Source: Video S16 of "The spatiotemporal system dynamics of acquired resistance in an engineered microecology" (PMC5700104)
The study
The authors build two non-motile E. coli strains. The "killer" constitutively makes the diffusible quorum-sensing molecule AHL; the "prey" carries a circuit in which AHL bound to LuxR switches on a lysis protein. Arabinose and IPTG induce LuxR in the prey. They film how the two strains grow together on rich agar plates and model it.

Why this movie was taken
It is a robustness test using a larger plate (13.5 cm diameter, versus 8.5 cm in the other experiments), without arabinose or IPTG. Prey was spread over the whole LB plate and dried, then killer was dotted at the centre. The plate was kept at 37 °C on a flatbed photo scanner, one image per hour; the printed clock runs from 0 to 100 hr. Single panel, reflected-light colour scan, no fluorescence readout. In some of the paper's videos a red overlay marks the local rate of brightness change; the reddish background suggests it is used here, but this is not stated for this file. No scale bar.

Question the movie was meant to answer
How does growth across the plate change with time and distance from the central killer dot, and does plate size matter?

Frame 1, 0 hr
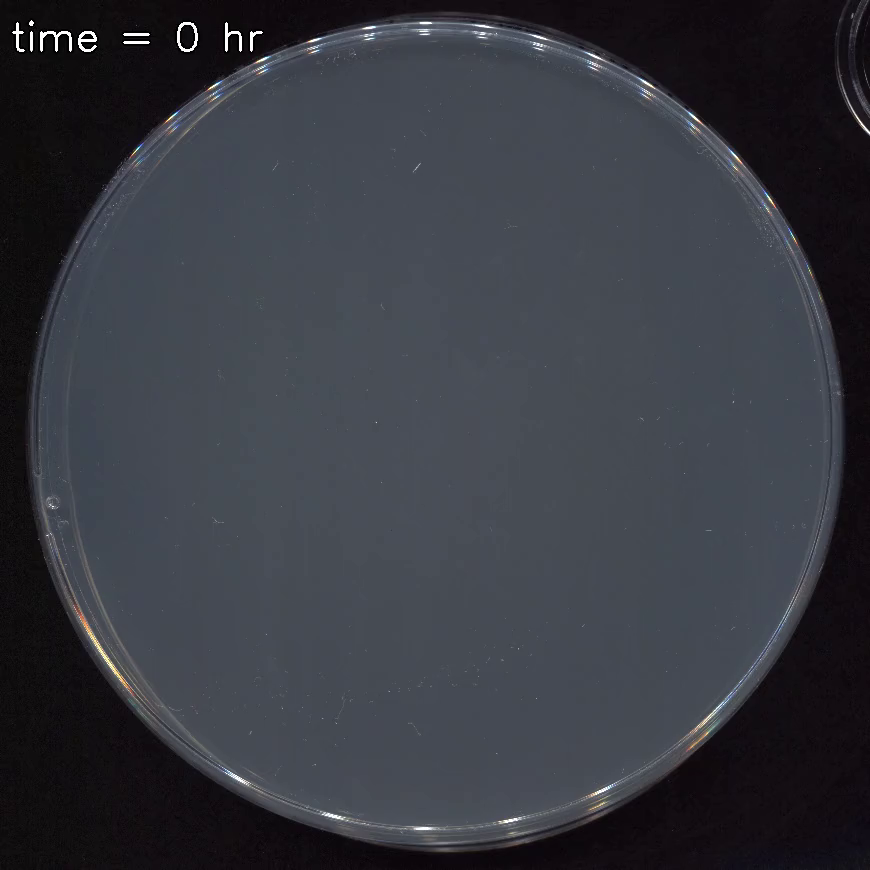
Two non-motile *E. coli* strains share this plate. Their cells can spread only by dividing and pushing outward, so the strains must interact at a distance through diffusing molecules. Killer cells make AHL constitutively, and it should seep through the agar from the central dot. In prey cells AHL binds LuxR, and the complex switches on a lysis gene that bursts the cell. No arabinose or IPTG is present here, so prey LuxR should be at a low, leaky level, and any killing would depend on that leak. Both strains also draw on the same nutrients.

The larger plate tests how far the killer's influence extends. For a small molecule like AHL, I would estimate diffusion of only a few centimetres in 100 hours, against a radius of nearly 7 cm, so the outer prey may grow almost independently of the killer.

At 0 hr neither population is dense enough to scatter detectable light. The agar is nearly uniform from centre to rim, with no prey lawn and no killer colony visible at the middle. The inoculated cells are presumably alive and in lag phase or just beginning to divide, but the scan cannot show that. This bare agar is the baseline: later brightening should mainly report accumulating cell mass, without distinguishing living from dead cells.

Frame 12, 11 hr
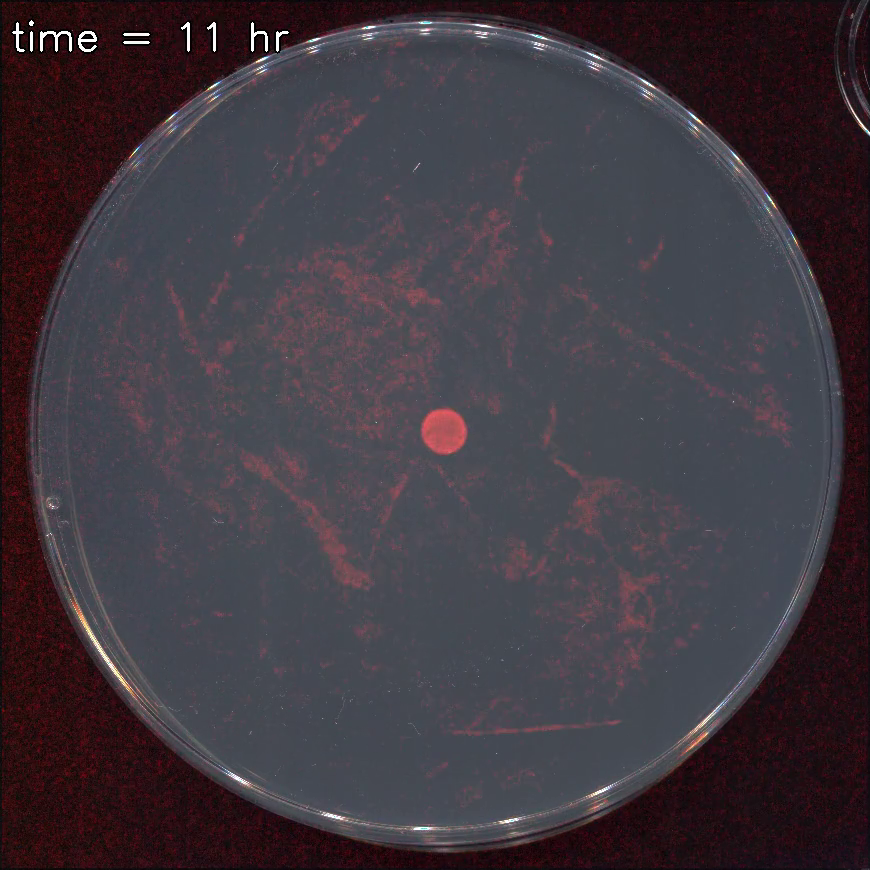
The killer has grown into a dense central colony, and the prey lawn is just starting to become detectable. The overlay marks where brightness is changing, here almost everywhere a rise; its speckle outside the dish is scanner noise. The killer disc is faint at 7 hr, strong by 9 hr and stronger still at 11 hr, while its diameter stays near 7.6 mm. Its cells therefore seem to be filling and thickening the original droplet's footprint, as expected for non-motile bacteria.

Prey becomes visible only between 9 and 11 hr, as irregular patches and straight streaks. These probably record uneven spreading: areas seeded with more cells cross the detection threshold first. The killer's lead likewise probably reflects a denser inoculum, not intrinsically faster growth.

Prey patches lie both near the killer and far out, with no ring centred on it. So seeding density, rather than AHL, appears to set the pattern so far. AHL is presumably accumulating, but no killing is evident yet.

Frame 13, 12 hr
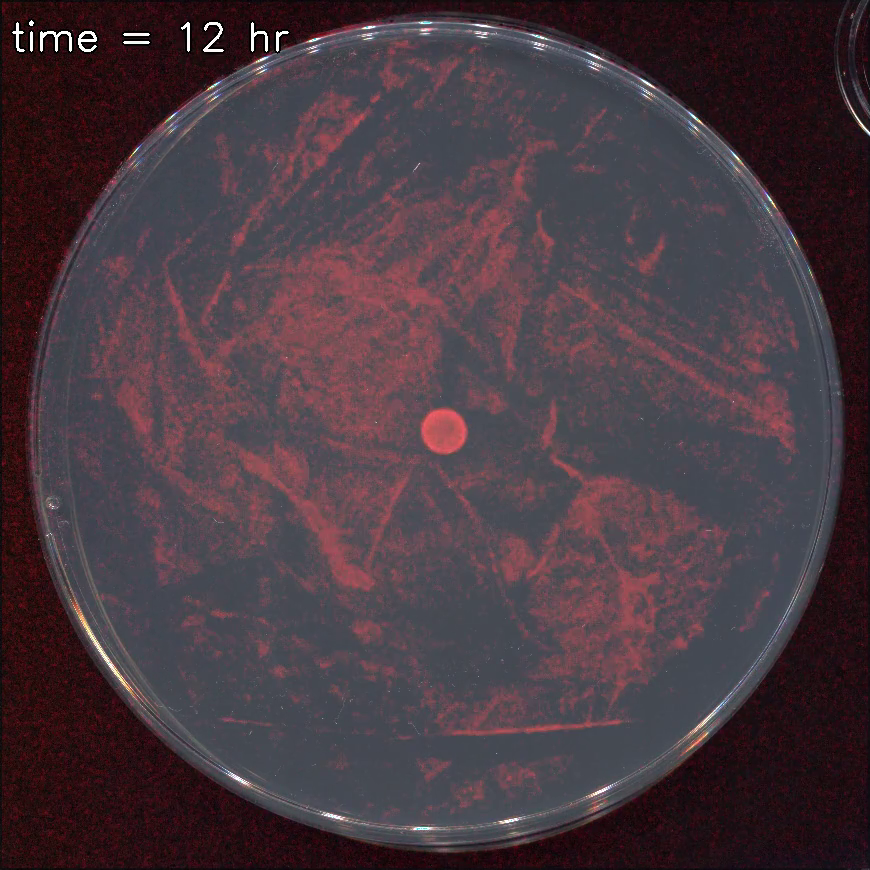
The prey is in rapid growth, and in one hour much more of its lawn has become dense enough to detect. The patches and streaks seen at 11 hr intensify in place, and new growth appears between and beyond them, near the killer and out toward the rim. Non-motile cells could not crawl that far in an hour. More likely, cells were already there: the light scattered by much of the lawn roughly doubles in this hour, enough for about one further doubling to lift thinner-seeded areas over the threshold.

The killer colony keeps its width of about 7.6 mm. The overlay looks stronger at its rim, but its whole interior keeps brightening by about as much each hour as before, so crowded central cells are still adding mass and the colony is thickening throughout.

Prey grows almost up to the killer on some sides and leaves gaps on others. Those gaps are lopsided and resemble distant ones, so they suggest sparse seeding; no AHL-driven lysis is evident yet.

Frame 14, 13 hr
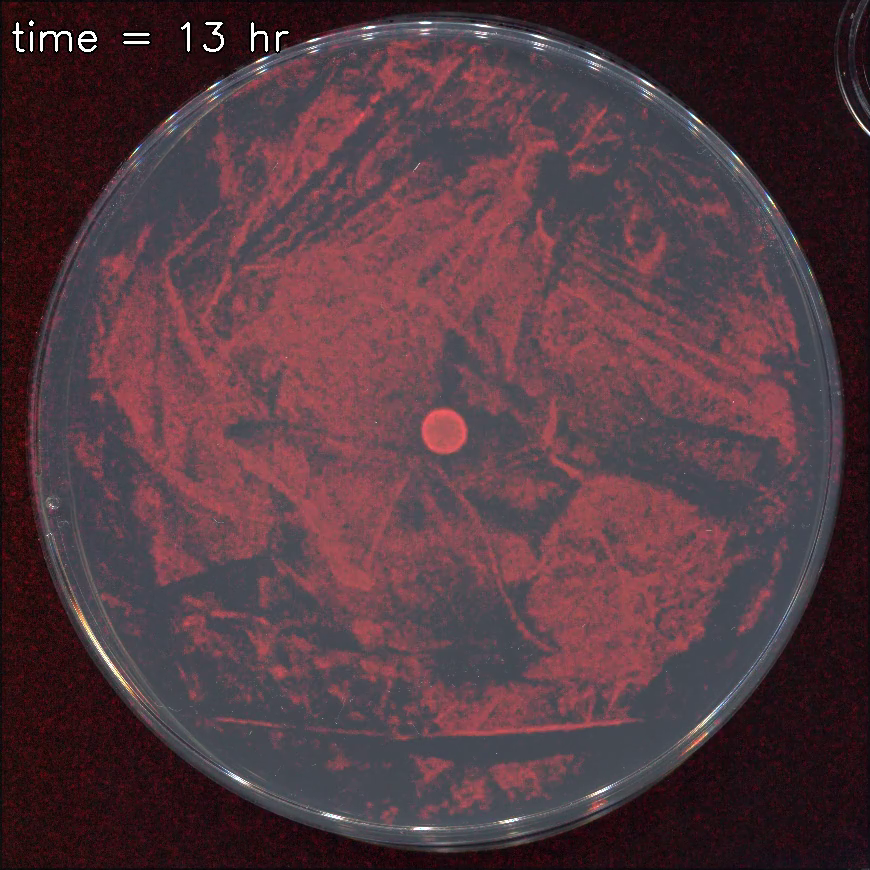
The prey lawn is still in fast growth, and thinner-seeded areas are now catching up with the early ones. Prey patches that were separate at 12 hr merge into broad, nearly continuous sheets, most clearly between the killer and the rim. Several early streaks now stand out less from their surroundings, probably because neighbours one or two doublings behind are reaching similar growth.

Many gaps keep straight, sharp edges, as expected if non-motile prey cannot invade poorly seeded agar within an hour.

Prey within a few millimetres of the killer has begun to lag. It started level with the rest of the lawn at 11 hr, yet during this hour it brightens less than prey farther out in nearly every direction, including the well-seeded side. The lag is slight and easily hidden by the uneven seeding. Early nutrient competition and AHL acting through leaky LuxR could each cause it, and no cells are seen to be lost.

The killer colony has not widened, and it brightens across its whole disc, so its cells are still piling up within the original footprint.

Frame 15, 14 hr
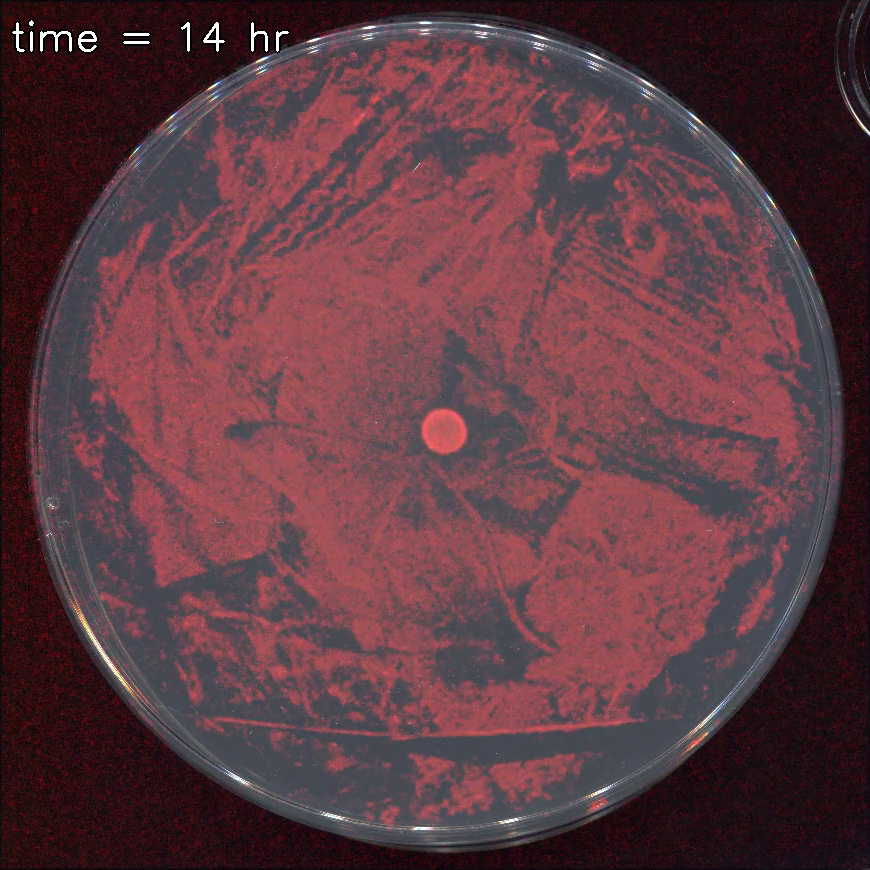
The prey lawn is still in its growth phase, and thin-seeded areas are now catching up over most of the plate. Much of the sparse sector near the rim, and the ground between the killer and the opposite edge, gains signal within this hour, joining earlier patches into an almost continuous sheet. Early streaks blend further into their neighbours, as thinner areas a doubling or so behind reach a similar rate.

The best-defined gaps persist, both beside the killer and far away, and shrink mainly by filling in from scattered sites within them. They probably received very few cells.

The killer colony keeps its width while its centre and rim brighten about equally fast. Prey immediately around it looks weaker and more speckled than prey farther out. The deficit now runs all the way round the colony: by this hour prey beside it has gained only about 60-90% as much brightness as prey two to three centimetres away, in well-seeded and sparse directions alike. Uneven seeding alone is therefore a poor explanation. Nutrient competition with the dense killer and growth inhibition through leaky AHL-LuxR are both possible, and the scan cannot yet separate them.

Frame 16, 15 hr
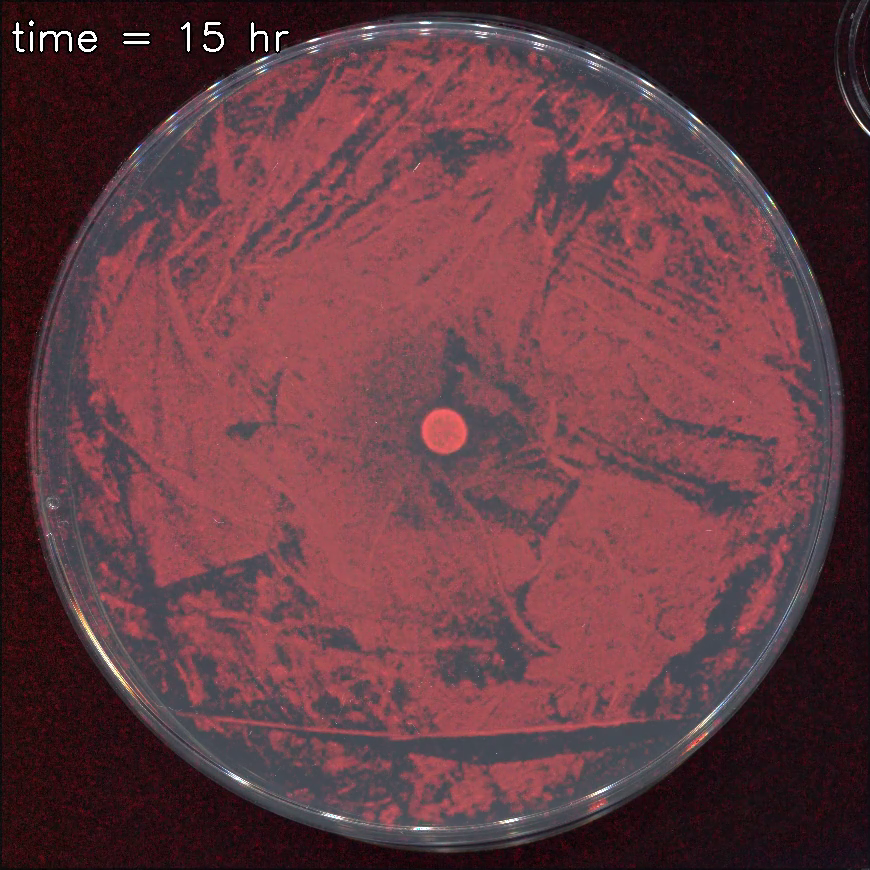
The prey is slowing visibly around the killer while it keeps growing over most of the plate, so the distance effect that was slight at 13-14 hr becomes plain. Prey beside the colony turns more speckled and weaker, most obviously on the well-seeded side.

The slowing is graded: prey beside the colony brightens at about half the rate of the distant lawn, and the deficit fades outward over a little more than a centimetre, about as far as small molecules should diffuse in 15 hours. Killer cells may have drawn down nutrients there, leaving nearby prey less to grow on, or AHL acting through leaky LuxR may be holding prey back. Prey here still gains brightness, only more slowly, so nothing shows cells being lost, and the two causes cannot be separated.

Farther out, sparse areas continue to fill in and the lawn evens out, while the sharpest gaps persist. The killer stays the same width and is still thickening across its whole disc.

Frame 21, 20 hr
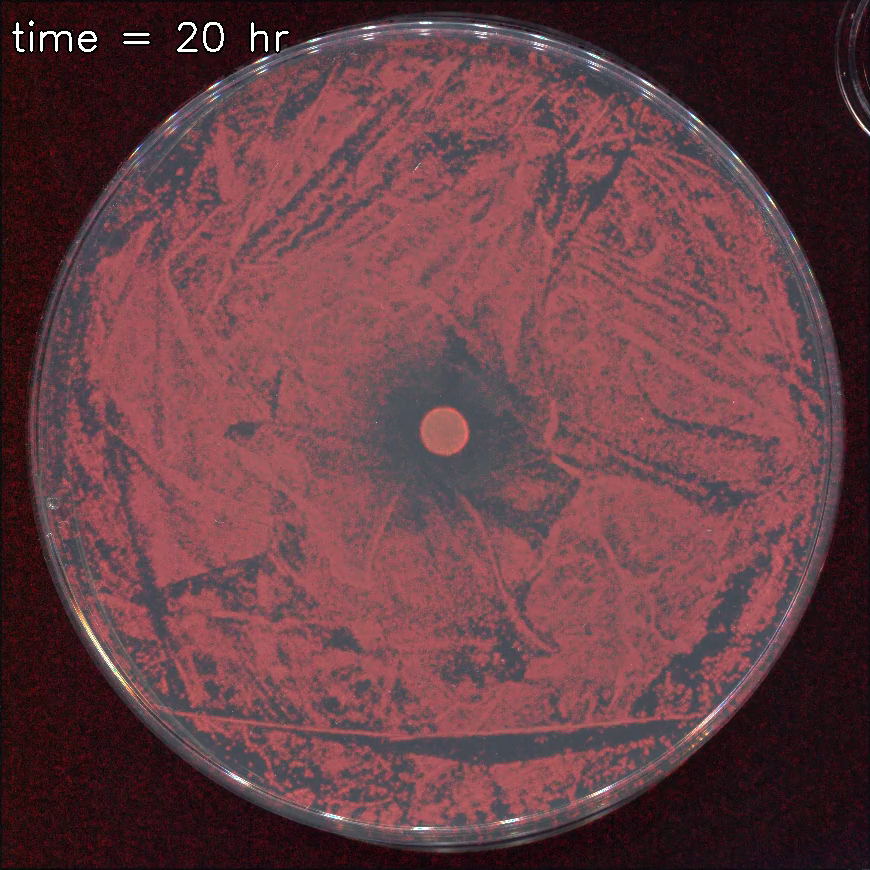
The killer's influence on nearby prey has become a nearly circular zone where prey growth has stalled. The patchy weakening seen at 15 hr loses its remaining signal outward from the colony, most clearly from 18 hr, leaving a zone close to 1 cm wide beyond the colony edge that fades gradually into the lawn. It crosses both well-seeded and sparse ground, so uneven spreading cannot explain it. Nutrient drawdown by the dense killer is probably a major cause; AHL-triggered lysis through leaky LuxR could add to it. Lost signal, if it reports rate, shows that growth has stalled, not that cells have burst.

The killer's interior fades steadily while a thin rim persists and widens very slightly, as expected if crowded central cells run short of nutrients and edge cells push outward.

Farther out, well-seeded lawn becomes mottled as prey there probably slows too, whereas streaks and borders of gaps stay active and scattered spots appear within gaps toward the rim, where cells have fewer competitors.

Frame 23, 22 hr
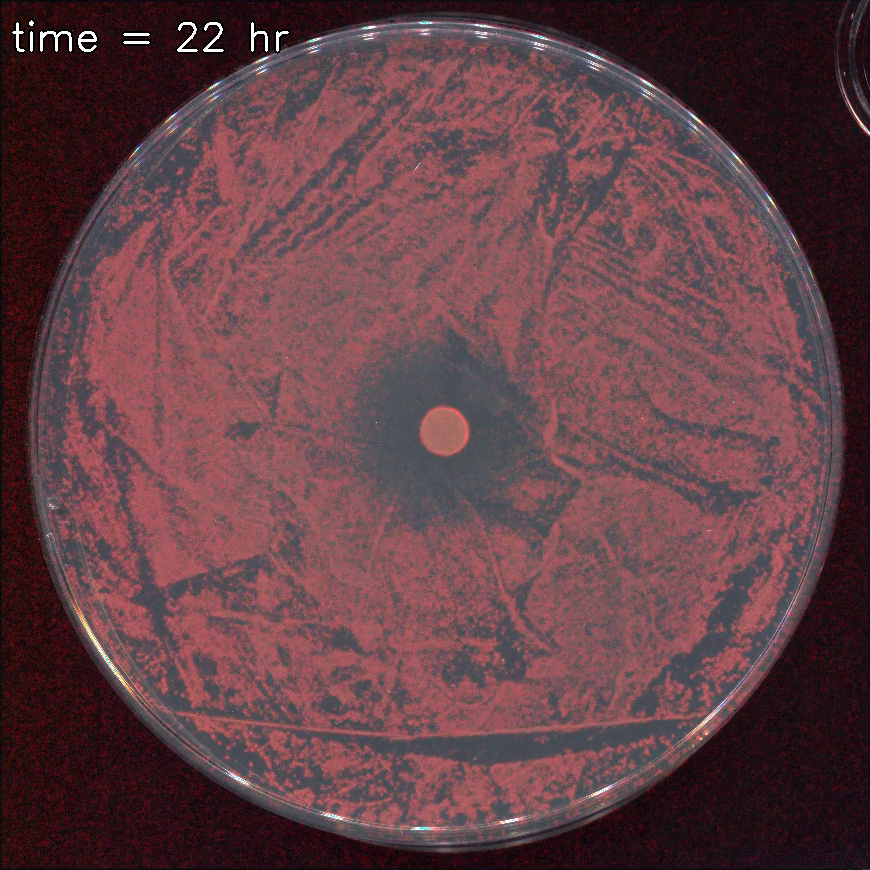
The zone of stalled prey around the killer is becoming more complete and moving outward by roughly 1-2 mm on its clearest sides. Its ground is now almost free of growth signal, and the inner ends of two dense prey streaks have faded while their outer parts remain active. Even heavily seeded prey therefore stalls first nearest the killer. A front about 1 cm beyond the colony fits either outward nutrient depletion or spreading AHL. A poorly seeded wedge inside the zone still looks slightly darker than its stalled surroundings, suggesting that prey material remains there and arguing against complete clearance by lysis.

Beyond it, the inner and middle lawn grows more mottled, while much of the outer lawn holds its signal. Crowded prey is probably slowing on its own shared nutrients, with the killer's drain adding to this only nearby. Scattered colonies in gaps near the rim keep growing. The killer's thin active rim persists with barely any widening.

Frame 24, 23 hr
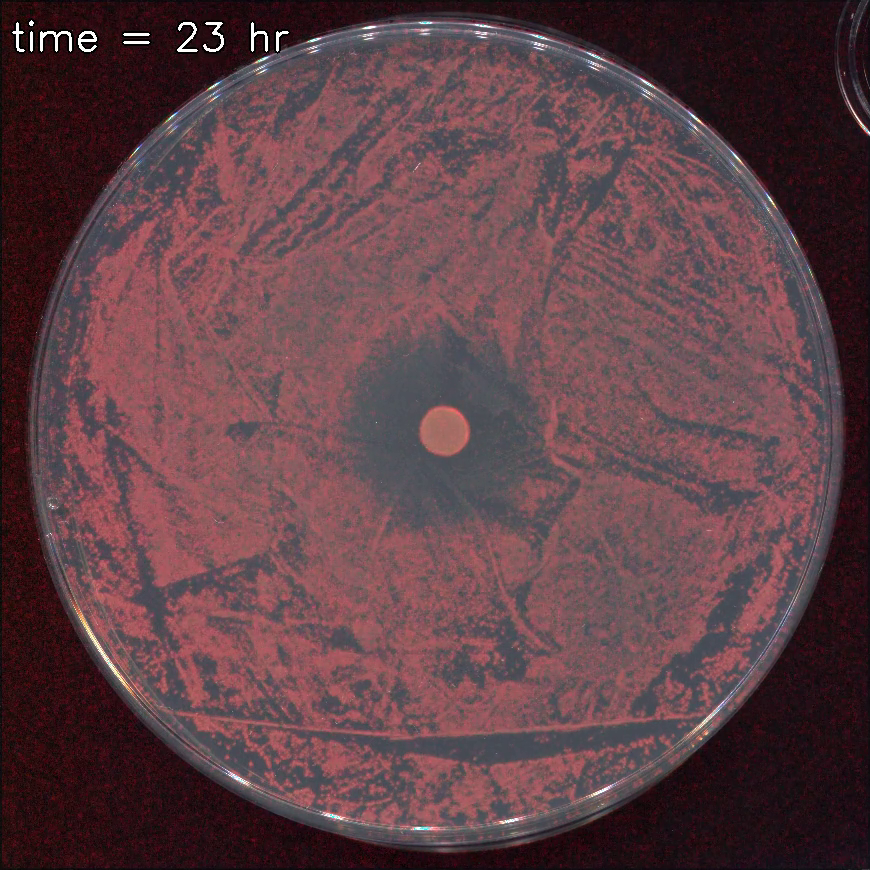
The prey is slowing across much of the open lawn, while the killer's stalled zone grows only a little. Its border creeps outward by about a millimetre or less, mainly where prey beside the zone was already speckled, and the patch of active prey at one side thins further. A dense streak just beyond the border still holds its signal. A small step like this fits a diffusion-limited influence, whose front advances more slowly as it gets farther from its source, but it does not separate nutrient loss from AHL.

The larger change is in the lawn between the zone and the rim, where even sheets become more mottled and signal increasingly lingers along streaks and gap borders. This loss is spread over several sectors with no front centred on the killer, so crowded prey is probably exhausting its own local nutrients. The gaps persist, and the killer colony keeps its width and thin active rim.

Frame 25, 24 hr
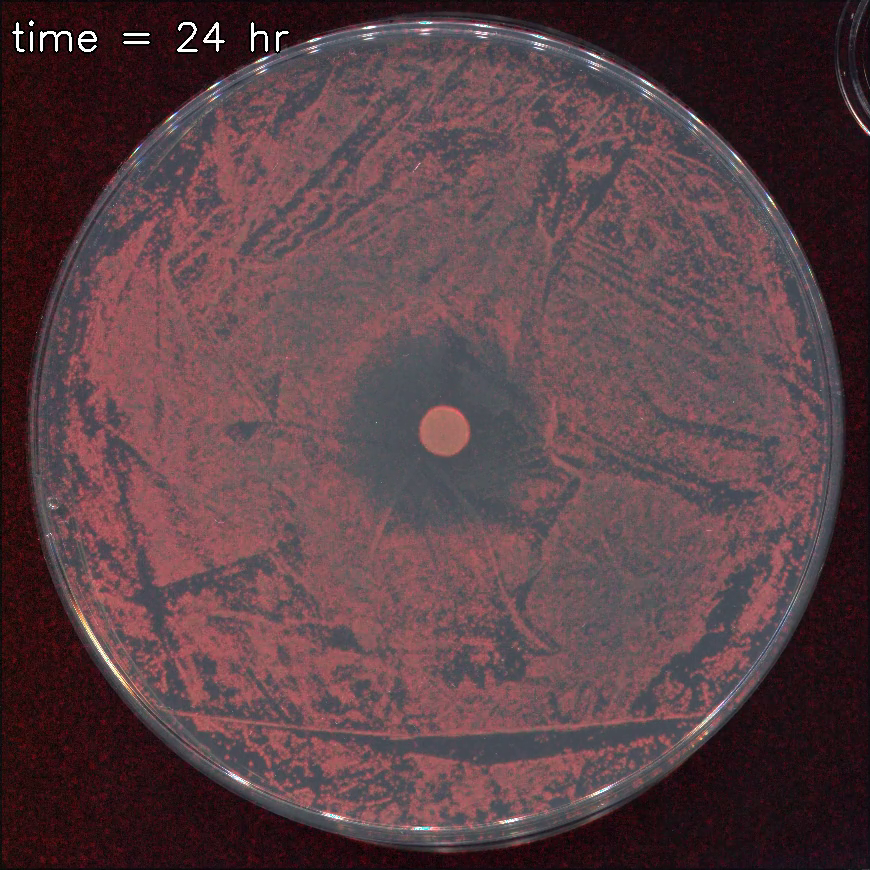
The prey lawn is slowing over most of the plate at once, while the killer's stalled zone hardly moves. The even sheets between the zone and the rim lose much of their remaining signal, most clearly in the broad sectors to either side of the killer, yet the lawn as a whole still brightens at roughly four fifths of its 22 hr rate, so growth is easing, not ended. Signal persists along streaks, gap borders and the scattered colonies near the rim, where prey has less competition. Such a wide, unfocused decline supports crowded prey depleting its own local nutrients.

The zone's border advances by about half a millimetre. On some sides, prey just outside the border keeps more signal than prey farther out. A killer nutrient sink alone would be expected to slow that bordering prey first. Perhaps the stalled zone consumes little and leaves more food for its neighbours, or that prey was simply seeded thinner; this weakens nutrient drawdown as the sole cause without demonstrating AHL-driven lysis.

The killer colony keeps a thin active rim as it slowly spreads, now about 8.2 mm across against 7.65 mm at 15 hr.

